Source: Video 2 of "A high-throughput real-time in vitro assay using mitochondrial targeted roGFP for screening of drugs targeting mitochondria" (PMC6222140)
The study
The authors build human cancer cell lines carrying a mitochondria-targeted, redox-sensitive GFP and image them live during exposure to cancer drugs and other compounds, to develop an image-based screen for agents that act on mitochondria.

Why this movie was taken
It compares a drug given alone with the same drug given after a mitochondria-targeted antioxidant, MitoQ. Cells are U2OS (human osteosarcoma), adherent in culture. Left panel: cisplatin alone. Right panel: MitoQ pre-treatment, then cisplatin. Both panels are transmitted-light DIC; no fluorescent marker is shown, so only cell shape and surface texture can be read. The panels are separate fields and differ in background brightness and in the cells present at the start. There is no untreated panel. The caption does not give doses; cisplatin is used at 150 µM elsewhere in the paper. The printed clock (apparently h:min:s) runs from 0 to about 11 h; about 46 distinct frames suggest roughly 15 min intervals (inferred, not stated). Scale bar 50 µm.

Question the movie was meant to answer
How do the form and state of cisplatin-treated cells change over time, and does MitoQ pre-treatment make any difference?

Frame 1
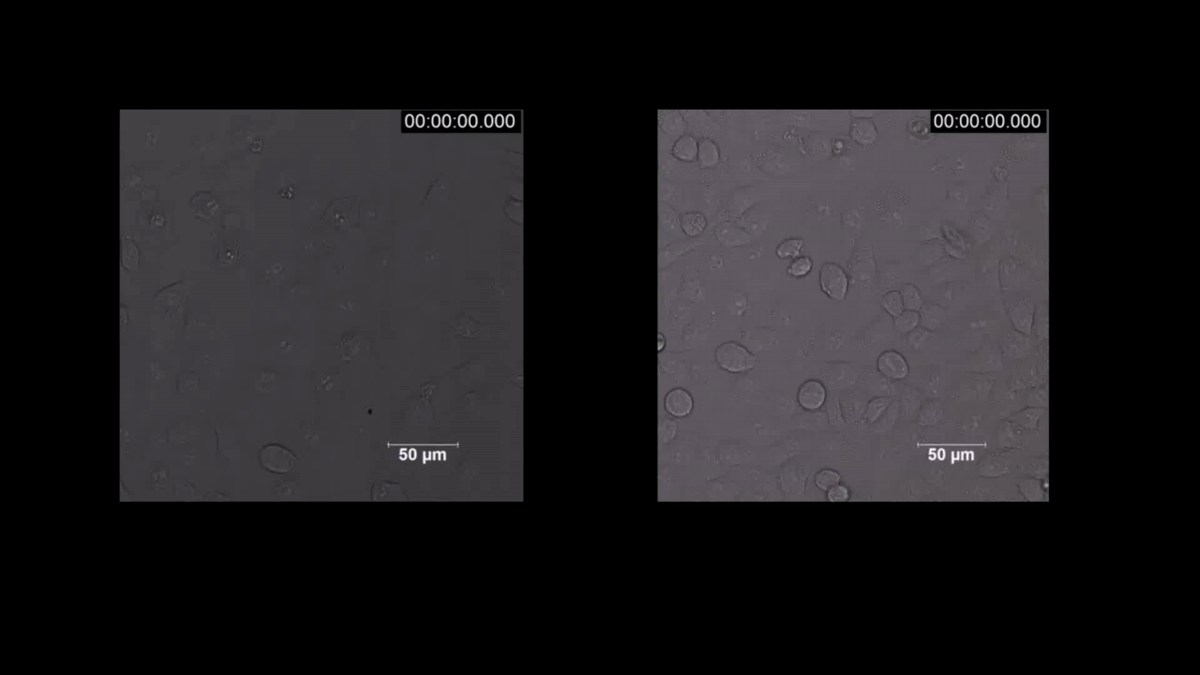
U2OS cells are osteosarcoma cells that normally lie flat on the dish, held by integrin adhesions and tensioned by actin stress fibres, and round up when they divide or die. Cisplatin is known from other work to crosslink guanines in nuclear and mitochondrial DNA and to raise mitochondrial oxidants. Enough damage, partly through p53 (functional in U2OS), can permeabilise the outer mitochondrial membrane and activate caspases, which make cells shrink, bleb and detach. MitoQ, a ubiquinone on a lipophilic cation, is drawn into mitochondria by their membrane potential and limits lipid peroxidation there. The experiment asks whether that protection changes the cells' fate.

At the start, most cisplatin-only cells are well spread, so thin that DIC barely shows their edges and mainly picks out nuclear and perinuclear detail; only a few are raised or oval. The MitoQ field also has flat cells, but more rounded ones, about 20 µm across with smooth outlines, some in touching pairs. These are probably mitotic cells and new daughters, or loosely attached cells; an early MitoQ effect cannot be excluded. Widespread blebbing is absent in both fields. Because the fields start differently, each is best judged against its own beginning.

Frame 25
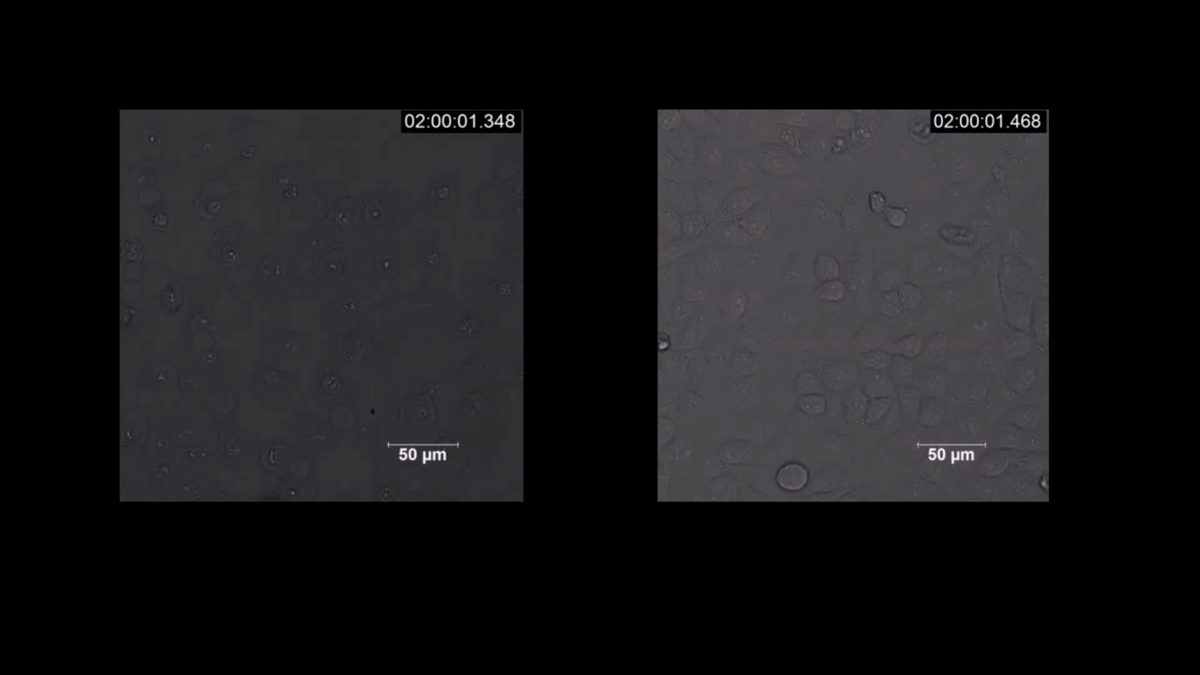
Cisplatin-only cells are already losing volume control. Within the first hour the long edges and raised oval cells of the start give way to compact granular centres, and many now carry a smooth, featureless disc beside them, about 13–17 µm across. At least eight such discs are present by 1 h, where one at most was clear at the start. They are probably membrane blisters filled with fluid, formed where bilayer lifts off a weakened cortex. Swelling and blistering with pump failure are known in oncosis (PMC11393741); membrane integrity is not measured here. Damage this early is probably too fast for p53-driven transcription alone, unless the drug was added before the clock began. No cell clearly divides.

The MitoQ-pretreated cells still divide. One round cell becomes a touching pair by 1 h and its daughters flatten by 2 h, and a raised oval cell also gives way to a pair; lineages are inferred from position at hourly steps. Cells past the G2 checkpoint can probably finish division despite new crosslinks, so this is not yet evidence of protection. One cell already looks injured: it rounds with knobs all over its surface by 1 h, and by 2 h a granular body joined to a smooth lobe stands there, unlike two equal daughters.

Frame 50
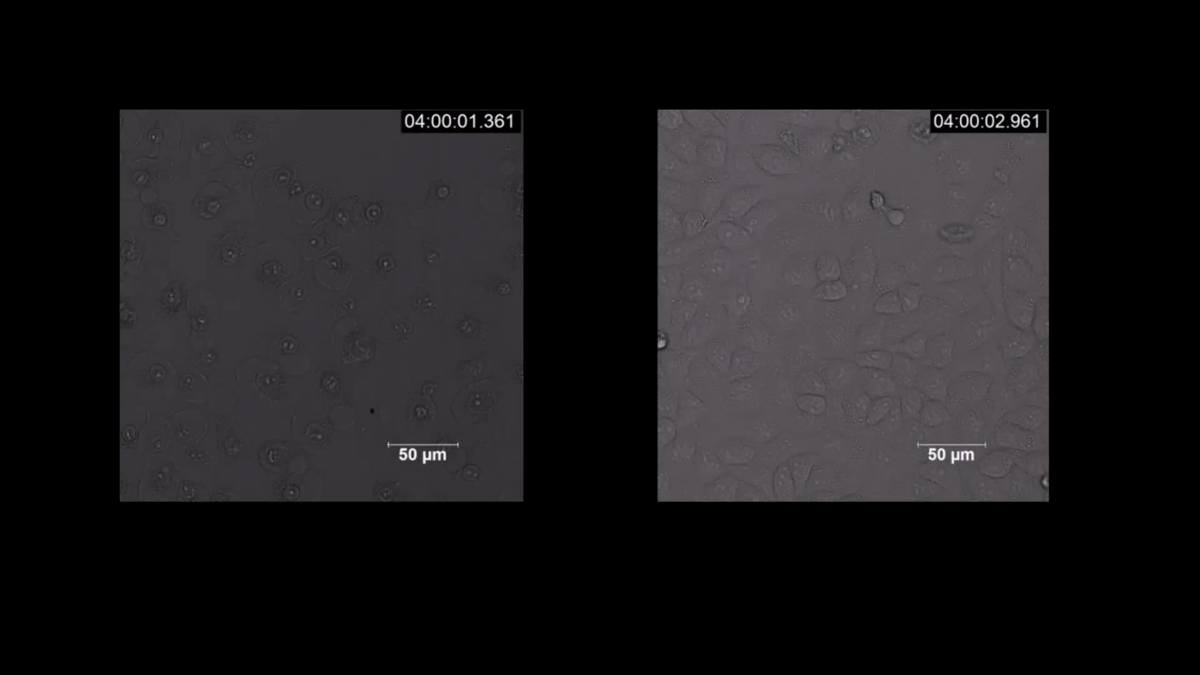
The MitoQ-pretreated cells still complete mitosis. The large round cell, about 20 µm across, is replaced by 3 h by two cells sharing a boundary, and by 4 h these daughters are flatter, as expected when integrin adhesions re-form. Most neighbours stay spread with clear edges. The injured cell with its smooth lobe barely changes for two hours: it neither re-adheres nor fragments, so it is probably dying slowly rather than dividing.

In the cisplatin-only field the swelling widens from local blisters to whole cells. Broad, smooth, rounded outlines about 25–35 µm across appear around more and more granular centres at 3–4 h, while most earlier blisters persist. The plasma membrane has probably ballooned as water enters, leaving organelles gathered at the nucleus; a thin, still-attached margin could look similar. The nuclei and their granules also stand out more, though brighter illumination and finer image detail contribute. No division appears, and smooth ballooning without knobbly fragmentation fits an oncosis-like injury better than classic apoptosis.

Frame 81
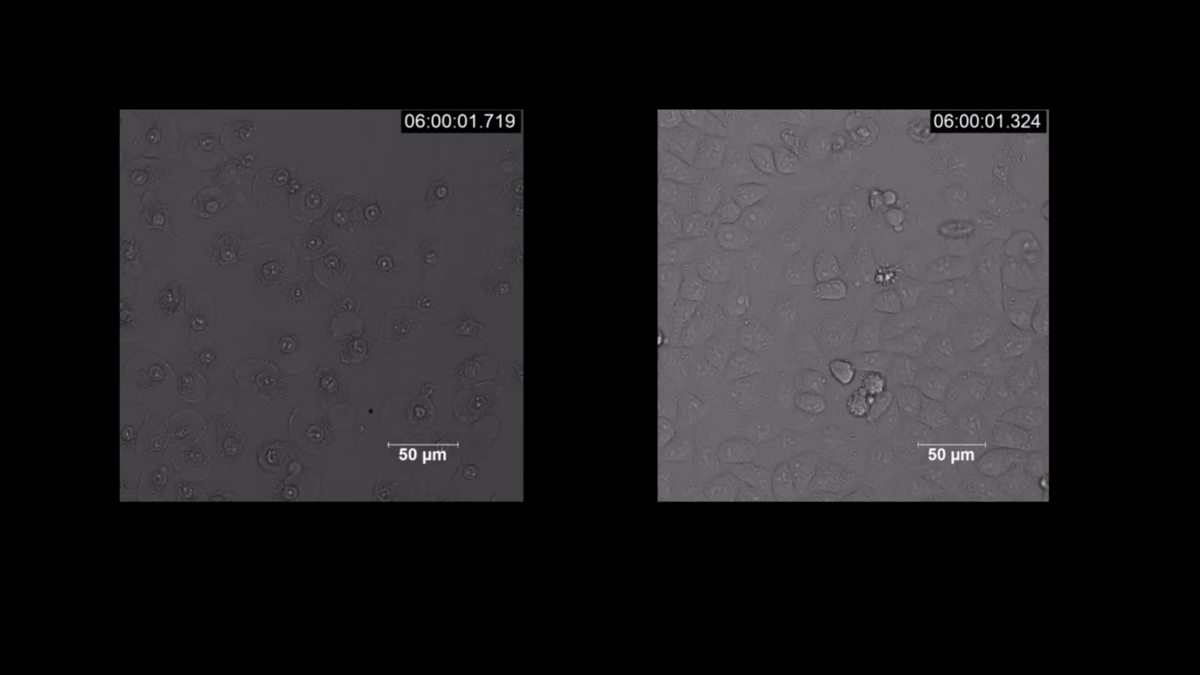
In the MitoQ-pretreated field, division continues while death spreads beyond the one early injured cell. By 5 h a rounded cell shows a line across its middle, probably a metaphase plate, and a fresh daughter pair lies nearby. By 6 h that pair has flattened and two spread cells replace the metaphase cell, so some cells still satisfy the spindle checkpoint and re-adhere. Between 5 and 6 h, however, three cells become knobbly clusters, consistent with caspase-cleaved ROCK1 driving actomyosin contraction (PMC8087448). Near the field margin, a cell that was contracted and blebbing at 5 h is by 6 h a thin, smooth balloon about 25 µm across with a little dense content, and the early injured cell inflates a second smooth lobe of about 8 µm. Blebbing followed by ballooning is the known course of secondary necrosis (PMC5216131), but permeability is not measured. Most neighbours remain spread.

The cisplatin-only cells stay fixed in place and none divides. Nearly all now show a distinct nucleus in granular cytoplasm, and many are surrounded by a broad, smooth outline. Swelling is still active: one blister that appeared by 4 h is about 20 µm wide by 5 h, and a new small one appears by 6 h.

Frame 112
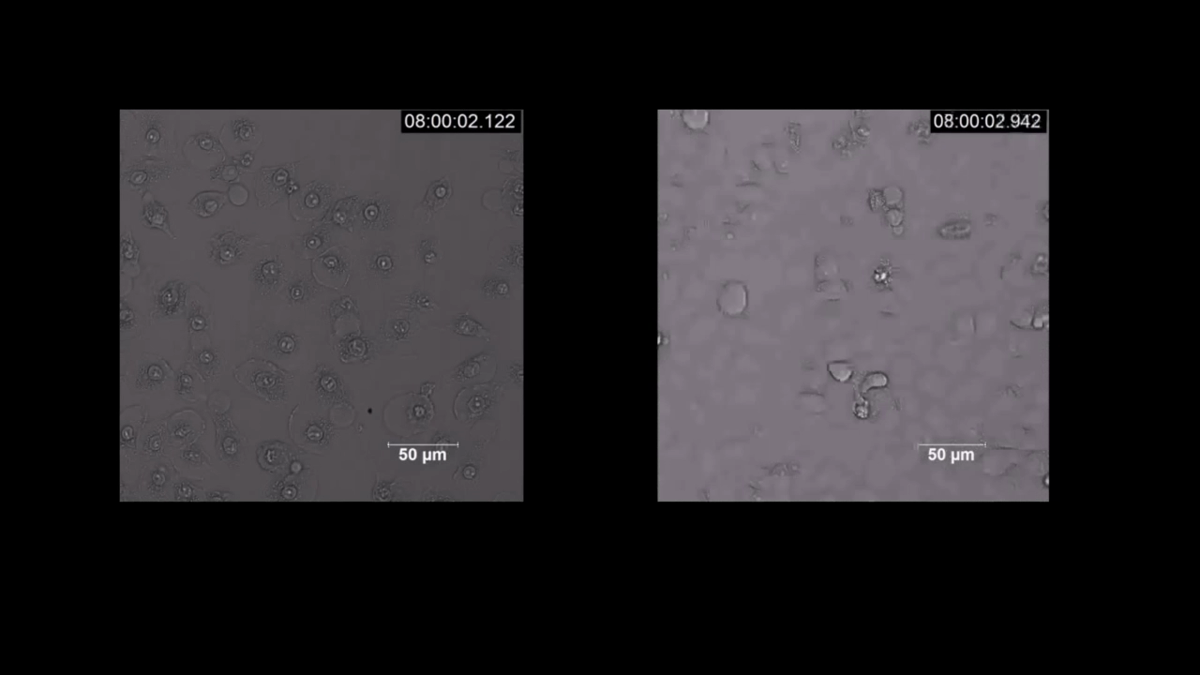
MitoQ-pretreated cells keep dividing while more of them die. By 7 h two flat cells round to about 20 µm, one with a line across its middle like a metaphase plate. By 8 h both round forms are gone; one is replaced by two low cells split by a sharp boundary, so it divided and re-spread within the hour, while the other's daughters are not resolved. Another cell has rounded elsewhere. Flat neighbours fade at 8 h because image detail is lost, not demonstrably because cells detached. The cell that had ballooned by 6 h is reduced to a compact remnant, a new knobbly cluster stands at the field margin where flat cells had been, and one earlier cluster becomes smaller, as in apoptotic shrinkage. Of the adjacent two, one is now a smooth curved lobe and the other a granular remnant. The early injured cell's second lobe has grown to about 12 µm by 7 h, so swelling follows blebbing in this field too.

Cisplatin-only cells remain fixed in place without division. Their swelling now goes both ways. One blister grows from about 10 µm at 7 h to 13 µm at 8 h, while some of the broad outlines around cells have lost their smooth margins, perhaps by leaking or collapsing. This fits a necrosis-like course rather than classic apoptosis.

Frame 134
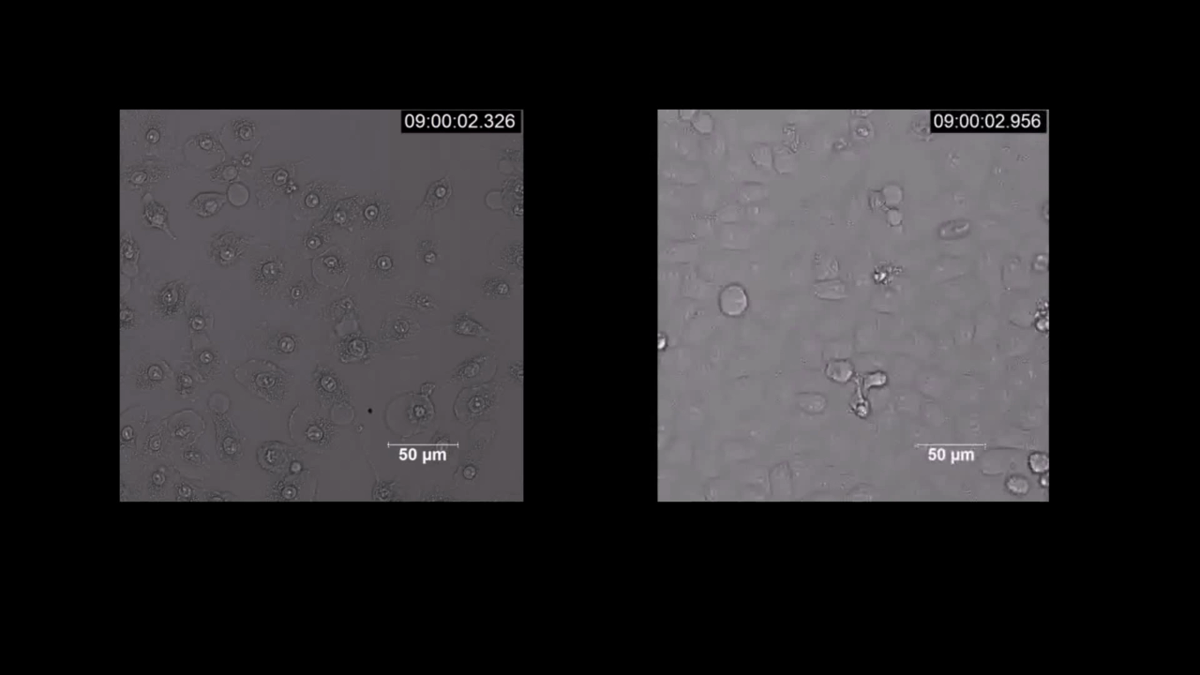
MitoQ-pretreated cells still pass through mitosis while death spreads to a few more. The cell that rounded by 8 h is still round at 9 h, with a line across its middle that probably marks a metaphase plate: chromosomes have aligned, but division is not yet seen. At the field's top margin, one round cell is replaced by two touching ones, probably daughters. Flat neighbours are visible again, so their fading at 8 h was lost image detail rather than detachment. In one corner, two cells that had been flat now stand raised with rough surfaces, consistent with new rounding and blebbing, and the knobbly cluster that reached the side margin by 8 h persists with more separate bodies. The smooth lobe beside the granular remnant keeps its short neck, so it is not simply swelling, though whether actomyosin still shapes it cannot be told.

Cisplatin-only cells stay collapsed around their nuclei without division. One blister keeps growing, to about 15 µm, while another beside a granular cell shrinks and becomes angular, perhaps as it deflates; rupture is not demonstrated.

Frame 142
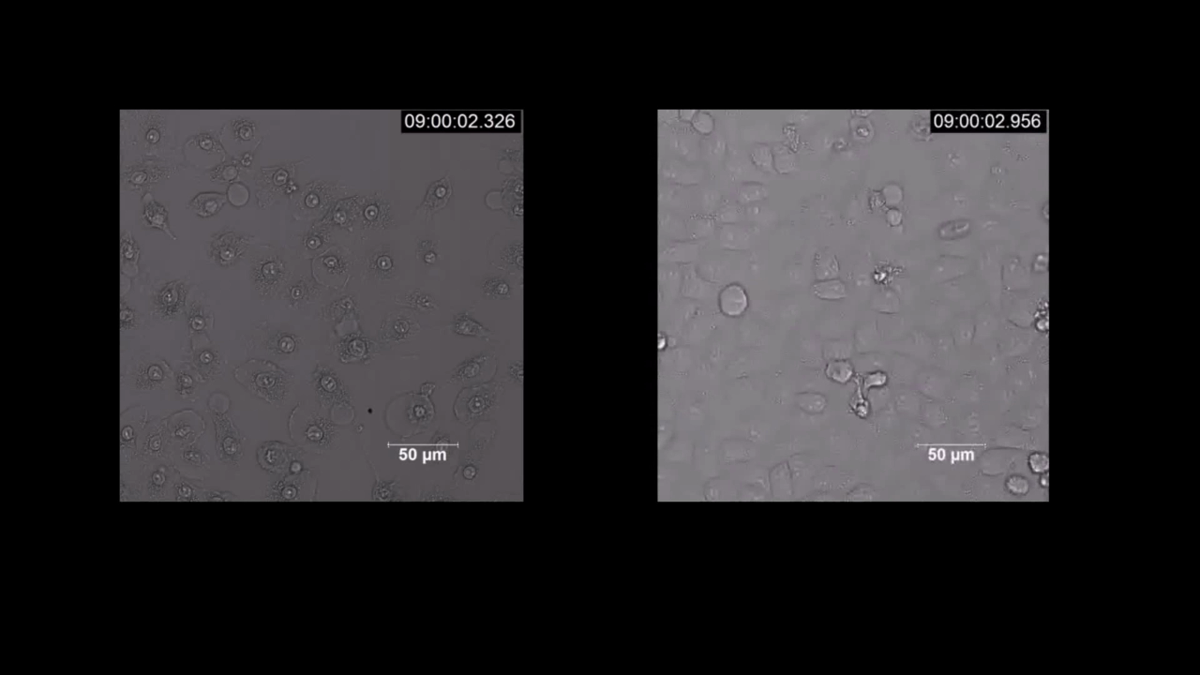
Neither population visibly changes, because both clocks stay at 9 h: this is the same moment seen again, so its stillness says nothing about arrest, survival or a pause in death. The MitoQ-pretreated cells' flat outlines become slightly clearer while every cell keeps its position. This supports the view that many neighbours are still spread and attached, and that their earlier fading was lost image detail.

The large round cell still shows the line across its middle, probably a metaphase plate, but no new time has passed in which its chromosomes could separate. It was already round at 8 h, and an hour or so of rounding is within the range of a normal or mildly slowed mitosis, so a spindle-checkpoint delay cannot be claimed yet. The blebbed cells, and the collapsed cisplatin-only cells with their blisters, are likewise unchanged.

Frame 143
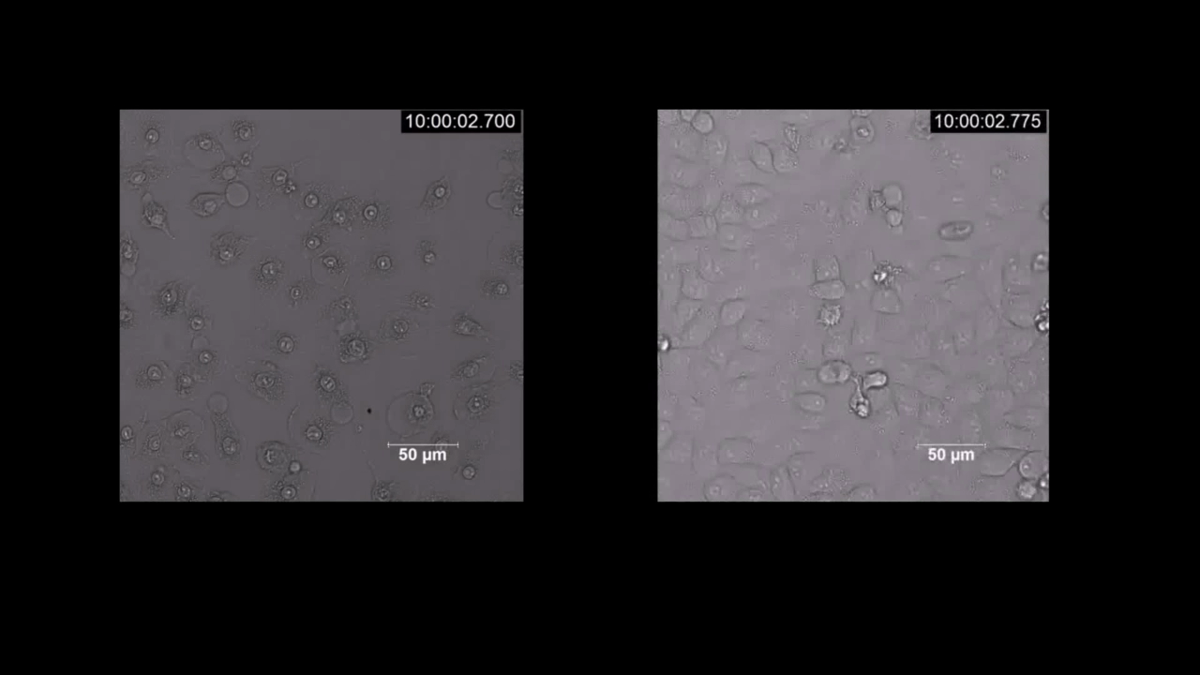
The large round MitoQ-pretreated cell has completed mitosis. Two spread cells now share a boundary at its site, one with a crisp raised edge and both with nucleolus-like spots, so chromosomes separated, the cell divided and the daughters re-adhered within the hour. That rules out a prolonged spindle-checkpoint arrest in this cell.

Death continues beside it. A cell covered in short projections now stands below a spread pair, where no raised cell was evident at 9 h and close to where a cell had been in metaphase at 7 h; it could be a daughter, but position alone cannot show this. Caspase-driven contraction fits, though blebbing can be reversible. One raised corner cell has changed into a thin, smooth balloon about 20 µm across with a dense granule inside. An earlier cell took the same path from blebbing to ballooning and then shrank to a remnant, so this is probably secondary necrosis rather than recovery. The rough cell beside the short-necked lobe becomes broader and smoother.

Cisplatin-only cells stay collapsed and in place, with no division. One blister is still enlarging, to about 16 µm, while another continues to shrink and turn angular, so volume control is still failing rather than settled.

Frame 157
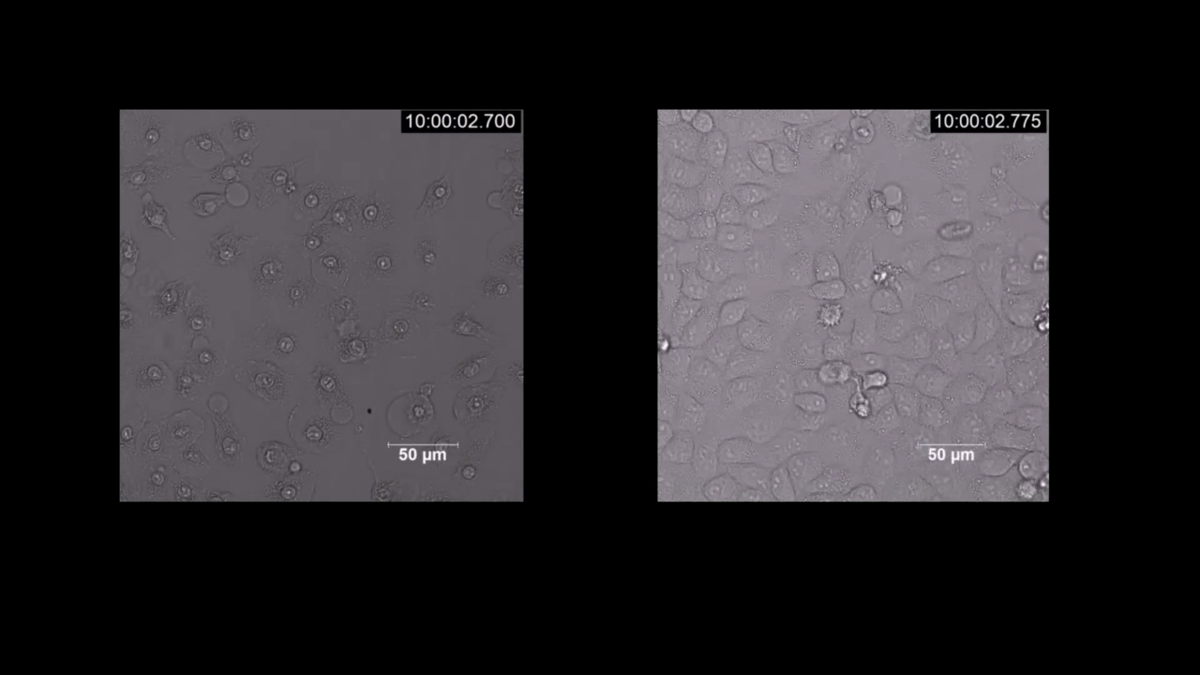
Neither population changes, because both clocks stay at 10 h. This is the same moment with more detail resolved, so the stillness says nothing about arrest, survival or slower death.

The added detail does show the state of the MitoQ-pretreated cells better. Most form a nearly continuous sheet of flat, polygonal cells with visible nuclei, so adhesion and spreading persist in the majority while a minority are blebbed or collapsed. The two daughters of the recently divided cell both show nucleolus-like spots, so they have returned to interphase. The knobbly cell below the spread pair carries short projections around its whole edge. Blebbing or retraction fibres could produce these, so death is not established.

A separate raised oval body with a streak along its length lies among flat cells. It has kept this place since the first hours, so it is not the cell that has just divided and is unlikely to be in an ordinary mitosis; it may be a dead cell or other material.

The cisplatin-only cells remain isolated, with distinct nuclei in collapsed granular cytoplasm and several round blisters. The contrast between fields fits MitoQ protection, but their different starts and the lack of an untreated control limit that inference.

